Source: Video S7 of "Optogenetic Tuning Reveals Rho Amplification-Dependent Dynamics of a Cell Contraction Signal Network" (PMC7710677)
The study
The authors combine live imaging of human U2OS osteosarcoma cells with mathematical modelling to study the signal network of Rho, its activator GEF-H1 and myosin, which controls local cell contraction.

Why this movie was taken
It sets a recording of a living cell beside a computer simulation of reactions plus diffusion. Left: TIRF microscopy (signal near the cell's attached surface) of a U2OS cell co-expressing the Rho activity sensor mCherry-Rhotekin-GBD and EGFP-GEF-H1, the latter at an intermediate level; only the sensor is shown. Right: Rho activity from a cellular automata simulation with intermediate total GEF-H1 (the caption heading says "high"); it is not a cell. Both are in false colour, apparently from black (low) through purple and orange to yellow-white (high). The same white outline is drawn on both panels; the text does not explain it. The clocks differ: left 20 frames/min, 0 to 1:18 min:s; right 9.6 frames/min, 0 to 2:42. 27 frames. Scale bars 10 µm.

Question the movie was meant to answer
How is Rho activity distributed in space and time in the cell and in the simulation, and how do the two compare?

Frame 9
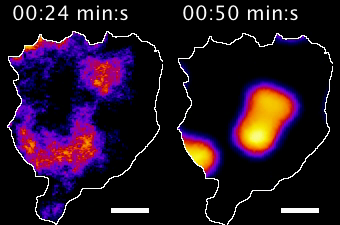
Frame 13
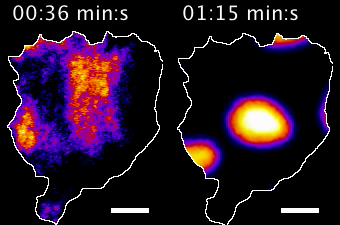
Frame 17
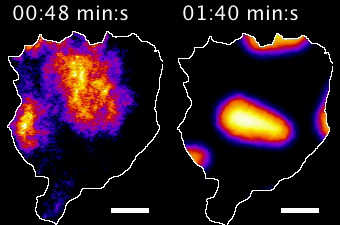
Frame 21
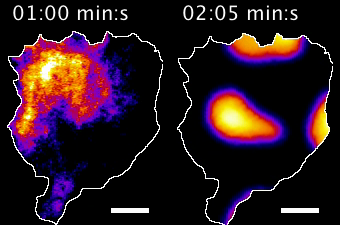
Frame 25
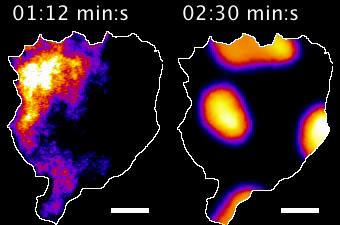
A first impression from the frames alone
Colliding Rho fronts fuse and strengthen instead of annihilating. Seen: twice in the cell, active zones meet across formerly quiet cortex. Each meeting is followed by stronger, longer-lasting activity: the fused column brightens over 30-48 s, and the corner rises to display saturation by about 63 s and stays there to the end. The simulated domain also reaches its highest level after fusing (1:08-1:15). Known: thin pulses in a classical excitable medium normally extinguish each other on collision because each is followed by refractory tissue. Inference: the zones may be wide relative to their refractory tail, or behave like bistable or mass-conserved domains, so that merging removes lossy edges and concentrates the activator. Rho contraction could then be focused where fronts converge. Alternatives are that each zone was still in its own rising phase, or that basal membrane moved closer to the glass.

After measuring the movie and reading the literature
Merging Rho waves: already reported, no amplification shown
In this one cell two patches of Rho activity twice join instead of wiping each other out, as the authors already report, but neither the recordings nor a re-run of the published model shows that joining itself makes the activity stronger.

Rho, the switch that makes the cell cortex contract, forms broad moving patches in cells with extra GEF-H1. The first reader saw patches join when they meet, rather than cancel as thin excitable pulses would, and proposed that joining strengthens them. What cannot be tested here is cause in the cell: there is no membrane marker, no unclipped recording and no experiment comparing one front with two.

The joining is real, in 2 of 2 meetings in this one cell. With colours converted back to intensity, the upper patch and inner arm are separate at 30 s and one object at 33 s; the column and marginal focus are separate at 54 s and one at 57 s. It is also already reported: the text says waves 'annihilated each other or merged', and Figure 5D/E shows this very event and its simulated counterpart.

Strengthening by joining is not shown. The upper region gained 26 units per frame before contact and 24 after, and the marginal focus brightened at a similar pace before it joined the column. Where the fronts met, activity peaked between the levels of the two parents. Two facts go the other way: growth was steepest around first low-level contact, and the meeting line outlasted the weaker parent. The corner does become very bright, but up to 45% of its region is clipped and the recording ends before it fades.

The simulated panel's one fusion gives a brighter mean but less total activity, and a domain that never merges reaches the same ceiling. I re-implemented the published equations and replayed 12 merges. Median peak was 1.75 with the partner, 1.80 with it switched off and its molecules returned, and 1.74 with it removed. With the merger the peak was lower than in the mass-returned run in 8 of 12, but higher than in the mass-removed run in 7 of 12. Freeing a different domain also raised the peak in 8 of 12, so the supply of molecules matters more than merging. The solver is not the authors' code and missed their low-GEF-H1 pulses.

In 2 other cells, 5 large merged waves (81-125) overlapped 4 unmerged ones (99-117), though the brightest in each cell had merged, and merged objects lasted longer in one cell and not in the other.

Best reading, about 75%: wide Rho domains still in their rising phase join and keep rising. Peak amplification is unsupported; a longer lifetime, and a special role for the corner, stay open. Fusion of GTPase waves is also known in models. The finding is real, ordinary and already in print; only its unsupported causal claim goes beyond that.

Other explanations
1. Merging amplifies or prolongs Rho (first reader): about 12%. For: simulated fused domain's mean rises 154 to 190; steepest cell growth overlaps first low-level contact; the against-list above. Against: model 8 of 12 lower than the mass-matched no-partner run; no slope gain over the whole window; unmerged domains match it. Lifetime is less well excluded than peak.
2. Local geometry or membrane-glass distance makes the corner bright: about 30% as a contributor. For: the scalloped edge is bright from frame 1. Against: quiet right-hand cortex stays near 0, so no global focus change; a local one is untested.
3. Competition for a shared pool: about 35% as a contributor. For: in the model, freeing a merging partner's mass raises the survivor's peak in 8 of 12 events, and freeing a different, non-partner domain's mass also raises it in 8 of 12 (by 0.02-0.13) while the merger is left alone, so the gain follows freed molecules rather than merging. Untested in the cell.
4. Display artefact: clipping is real in the corner but the rise below it is smooth; under 5% as the main cause.

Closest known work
Nearest: PMC7710677 (source, opened), same fusion, same movie, same model; it also reports annihilation. Left as new: only the claim that fusion strengthens, which my tests do not support.
PMC7929972 (opened): GTPase models in which waves merge and change direction, and colliding waves 'break, amplify, move left and right'; theory only, Rac/F-actin.
PMC8484676 (opened): Rho wave domains, model and starfish oocytes; 'merging' in the passages read is of segmented regions, not fronts.
PMC11966648 (opened): analysis of this same network with travelling fronts; collisions not found in the passages returned.
PMC8116050, PMC7563139, PMC5916526 (openings only): competition versus coexistence of GTPase spots, relevant to rival 3.

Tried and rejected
Collision seam as a bright ridge: intermediate between the parents. Sustained slope gain at contact: none. Repeated frames or focus jump: frame differences smooth (5.3-12.7), quiet cortex near zero. Conservation in the simulated panel: integrated signal declines. Merged versus unmerged waves: 5 versus 4 large events, one merged event truncated at the clip start; only abrupt joins count, so gradual joins (mmc5 frames 203-211) sit in the unmerged group and blur the comparison. Model: 12 events are not all independent (some share domains or follow within 5-15 s), several show no change in any arm, and the intact peak can belong to the partner. My solver stays silent at GT=0.06, where the authors show pulses, so it is used only at GT=2.0, where its peak activity (about 1.6-2.1) is close to their 0-1.75 colour bar. My first submission said 9 of 12 for the mass-returned comparison; the correct count is 8 of 12.

